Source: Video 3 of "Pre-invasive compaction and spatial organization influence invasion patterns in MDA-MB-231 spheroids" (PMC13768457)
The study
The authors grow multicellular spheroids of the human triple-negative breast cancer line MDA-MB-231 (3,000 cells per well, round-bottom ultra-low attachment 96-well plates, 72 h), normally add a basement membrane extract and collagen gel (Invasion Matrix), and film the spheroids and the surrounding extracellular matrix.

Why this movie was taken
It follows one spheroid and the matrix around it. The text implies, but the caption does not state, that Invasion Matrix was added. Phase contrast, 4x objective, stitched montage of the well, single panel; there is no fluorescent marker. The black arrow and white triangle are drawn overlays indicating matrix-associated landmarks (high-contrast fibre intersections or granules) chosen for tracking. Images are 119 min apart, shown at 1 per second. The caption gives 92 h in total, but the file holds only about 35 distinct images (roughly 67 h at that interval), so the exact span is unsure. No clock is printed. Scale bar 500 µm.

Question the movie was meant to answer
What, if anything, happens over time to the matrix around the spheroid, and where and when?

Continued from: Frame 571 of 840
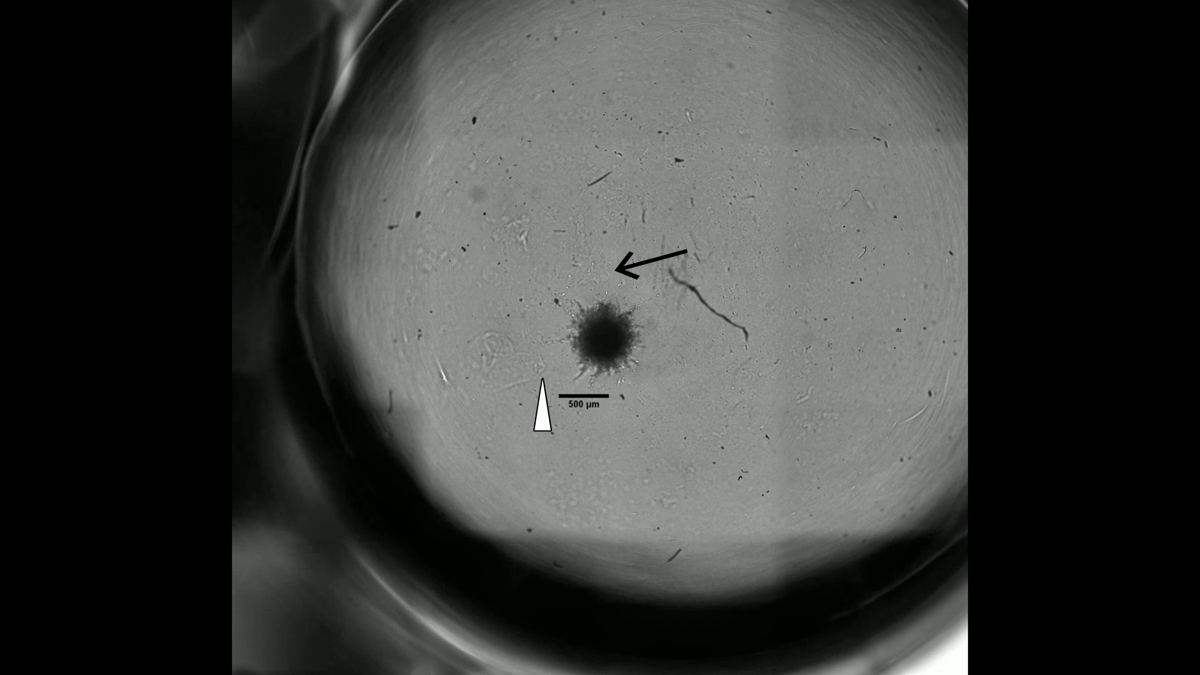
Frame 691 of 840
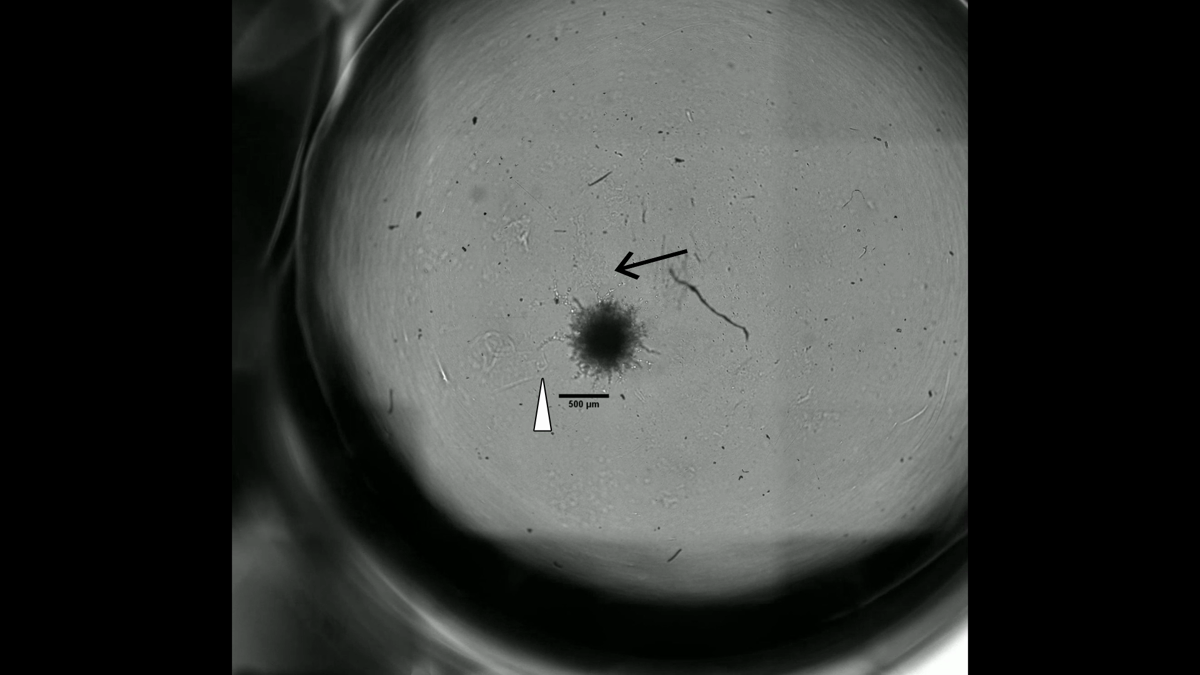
The invading cells are filling in the zone around the spheroid as well as extending it. By about 46 h the separate strands of the last note have merged at their bases into a denser, hazier collar, with finer branches beyond it. Most tips reach roughly 150-200 µm past the core, and one strand on the side toward the lower end of the long dark fibre reaches perhaps 250-300 µm. The thickening is gradual, so more cells are probably leaving the aggregate along openings made by the leaders; division within the strands could add to it.

Bright rounded bodies are prominent again beyond the rim on the arrow side, perhaps detached or rounded cells. The thin beaded strand on the triangle side has lengthened until it meets the upper end of the looped fibre, so it is more likely a row of cells than a fibre merely brought into focus.

The matrix keeps moving inward. The wavy fibre at the arrow now lies about 80-100 µm nearer the spheroid than at the start and is breaking up into fine texture that moves in with it; the looped fibre at the triangle has moved about 50-70 µm and has left behind a small dark granule that once lay inside its loop. That granule and the long dark fibre stay put, probably because they rest on the well floor, so they cannot report gel movement.

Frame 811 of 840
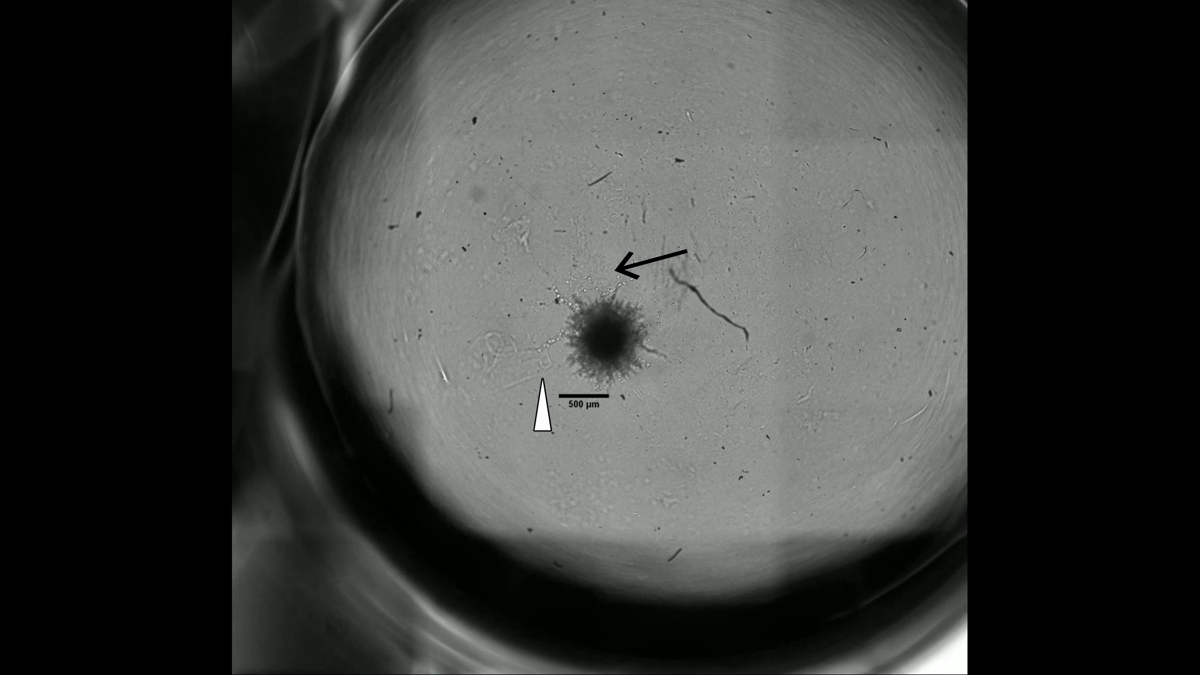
By about 54 h the invading cells have broadened the collar around the spheroid and are extending a few leading strands beyond it, while the gel moves further in the opposite direction. The collar's strands thicken and crowd together gradually over this interval, mostly reaching 150-200 µm past the core, as expected if more cells follow the leaders; proliferation could contribute. The strand toward the lower end of the long dark fibre is darker and reaches perhaps 350 µm, while another has grown toward the arrow landmark.

Bright, beaded lines now run from the rim on the arrow and triangle sides. The one on the triangle side has passed the end of the looped fibre and continues outward, which fits a row of advancing cells.

The looped fibre has been drawn in about 40 µm during this interval, its fastest movement so far at nearly 5 µm per hour, and has now moved about 80-110 µm in all. Arrow-side texture has moved roughly 105-125 µm. Around the whole spheroid, matrix 0.4-0.8 mm from the centre has moved inward by typically 45 µm, that at 0.8-1.1 mm by about 25 µm, and that beyond 1.7 mm by nothing measurable. This centripetal, distance-dependent pattern, with fixed debris in the same field, is best explained by pulling from the spheroid and its strands. It is uneven: the arrow and triangle sides, which carry long beaded lines, move most.

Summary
MDA-MB-231 cells invade outward from a compact spheroid while the surrounding matrix is drawn inward. Integrin grip, actomyosin pulling and matrix cutting are known from other collagen cultures and were not imaged here. The file holds 28 distinct images, about 54 h at 119 min each, so the 92 h in the caption is not all shown. For about the first 8 h the aggregate stayed near 500 µm across, sent out no strands and moved its surroundings by no more than about 10 µm. By about 14 h its rim was ragged, a chain of small bodies, probably cells, had crawled out to the arrow landmark, and the fibre there had begun to shift. By about 26 h radial spikes surrounded the rim, by about 36 h thicker branched strands did, and by about 46 h these had merged into a collar. By about 54 h the collar reached 150-200 µm beyond the core and one strand perhaps 350 µm. Over the same period the marked fibres moved about 0.1 mm toward the spheroid.

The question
The matrix moves centripetally. The wavy fibre at the arrow, about 0.65 mm from the centre, moves inward by roughly 10 µm by 14 h (frame 211), 30-40 µm by 26 h (frame 391), 55-70 µm by 36 h (frame 541) and 105-125 µm by 54 h (frame 811). The looped fibre at the triangle lags, with about 20 µm by 26 h and 30-45 µm by 36 h, then speeds up to 80-110 µm by 54 h. Displacement occurs around the spheroid but unevenly: at the end it is typically 45 µm at 0.4-0.8 mm from the centre, 25 µm at 0.8-1.1 mm and nil beyond 1.7 mm. Dark granules and the long dark fibre stay still even where pale fibres beside them move, so they are probably on the well floor, and drift is excluded. Similar inward fields that grow with time surround other tumour spheroids in collagen [PMC7192581]. Without a cell-free gel or a contractility inhibitor, cell traction is the best explanation but not proven.

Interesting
First, the arrow-side matrix began to move when the rim was only a short fringe, before sustained strands existed. In CT26 spheroids contractile forces act soon after seeding, and cutting the tensed collagen reduces invasion [PMC4896628]; in glioblastoma spheroids surface tension can also contract the gel before cells migrate [PMC11069407]. I am fairly sure of the early shift, though small, but not of its cause, because a few cells were already crawling out there. Embedded beads, frequent imaging and blebbistatin would test this.

Second, displacement is strongest where beaded lines of cells run, on the arrow and triangle sides, and the triangle fibre sped up after a strand grew out to reach it. Strands may pull locally, or may follow matrix already tensed. I am fairly sure of the coincidence but not of the direction of cause. Labelled cells with collagen reflection imaging, and laser cutting of one strand, would separate these.

Third, one strand outpaces the collar on the side toward the lower end of the long dark fibre, where the matrix has moved only about 30 µm. Long invasion may therefore not need the largest pull, and metalloproteinase-dependent clearing or an easier path could serve instead. With one strand in one spheroid, confidence is low; replicates with sparsely labelled cells and a metalloproteinase inhibitor would show whether leaders persist.

